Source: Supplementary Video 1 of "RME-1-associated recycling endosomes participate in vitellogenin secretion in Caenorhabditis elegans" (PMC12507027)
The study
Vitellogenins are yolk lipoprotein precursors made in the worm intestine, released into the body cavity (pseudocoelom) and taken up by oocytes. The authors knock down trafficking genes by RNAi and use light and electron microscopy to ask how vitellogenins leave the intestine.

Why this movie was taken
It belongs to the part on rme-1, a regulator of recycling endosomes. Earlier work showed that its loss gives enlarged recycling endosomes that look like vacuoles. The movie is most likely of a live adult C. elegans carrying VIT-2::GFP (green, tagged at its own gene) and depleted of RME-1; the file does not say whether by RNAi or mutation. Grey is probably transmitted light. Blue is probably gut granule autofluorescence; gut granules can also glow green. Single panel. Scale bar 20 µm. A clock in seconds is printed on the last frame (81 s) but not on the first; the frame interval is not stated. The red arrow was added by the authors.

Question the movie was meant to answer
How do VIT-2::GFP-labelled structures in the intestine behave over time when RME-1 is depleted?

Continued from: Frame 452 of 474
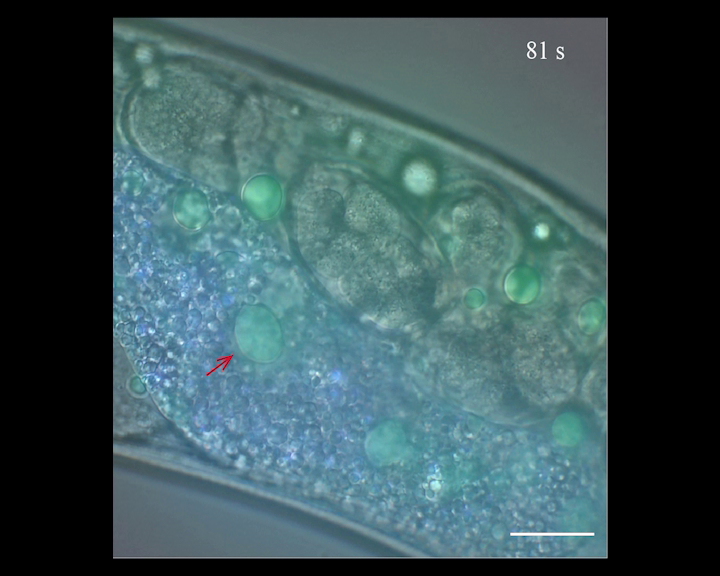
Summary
The worm's intestine makes vitellogenin and normally releases it into the pseudocoelom for oocytes. RME-1 helps membrane leave recycling endosomes, and in earlier work its loss swelled them into vacuoles. Here the depleted intestine holds VIT-2::GFP in droplets and as a diffuse haze, within a region the authors label an enlarged recycling endosome.

The opening frames are a held image. At 0 s two droplets, each about 9 µm wide, touch with a boundary between them. By 9 s they have joined through a waist 7 to 8 µm wide. The waist fills to a slight dent by 27 s, leaving an oval of about 16 by 10 µm. The oval then rounds slowly, to about 15 by 11 µm at 63 s and 14 by 11 µm at 81 s, without a clear plateau. The yolk therefore flows, probably as a viscous liquid pulled together by surface tension. Estimated volume is roughly conserved, and droplet and haze dim together as bleaching would make them, so most of the yolk probably stays inside. Meanwhile, VIT-2::GFP globules move among embryos outside the gut.

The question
The movie answers partly. It shows clearly that two VIT-2::GFP droplets in an RME-1-depleted intestine can fuse within 9 s and then round up, incompletely, over more than a minute (frames 225, 250, 300 and 350, then 400 to 450). Other intestinal VIT-2::GFP bodies do not visibly fuse, and the haze does not brighten, so no release is seen.

It does not show that the droplets lie inside a recycling endosome, whether each has its own membrane, or whether VIT-2 was on its way out or taken back up. There is no membrane marker, no control worm and only one fusion. In wild-type worms past reproduction, intestinal vitellogenin vesicles also enlarge, occasionally beyond 10 µm, and often fuse [PMC9649609]. The movie therefore cannot show that RME-1 loss causes this behaviour.

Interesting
1. The merged droplet joins broadly within 9 s, yet is still about 1.27 times as long as wide at 81 s. This could reflect viscous yolk, a slack membrane or packed organelles. Slow rounding is certain, its cause is not. Longer, faster imaging with a membrane marker, plus photobleaching half a droplet, would separate internal flow from outside constraint.

2. Outside the gut, a globule about 6 µm wide apparently reverses direction and then passes between embryos, while one about 10 µm wide lodges between embryo and gut. Fluid moving to and fro may carry yolk, with embryos trapping large globules. I am confident of the movement, less so of the reversal and the filtering, and the globules could lie in the pseudocoelom or the uterine lumen. Tracking globules of different sizes beside a uterine marker, with and without muscle paralysis or embryos, would test it.

3. Near the body wall, a cluster of three bright bodies draws together and appears as one round body by 72 s. Extracellular yolk may also coalesce, so fusion would not need intestinal machinery. My confidence is low: one body fades before the change, so overlap or focus could explain it, and the cluster stands out largely in transmitted light, so it may not be yolk. Rapid z-stacks and mixing isolated VIT-2::GFP globules would test it.

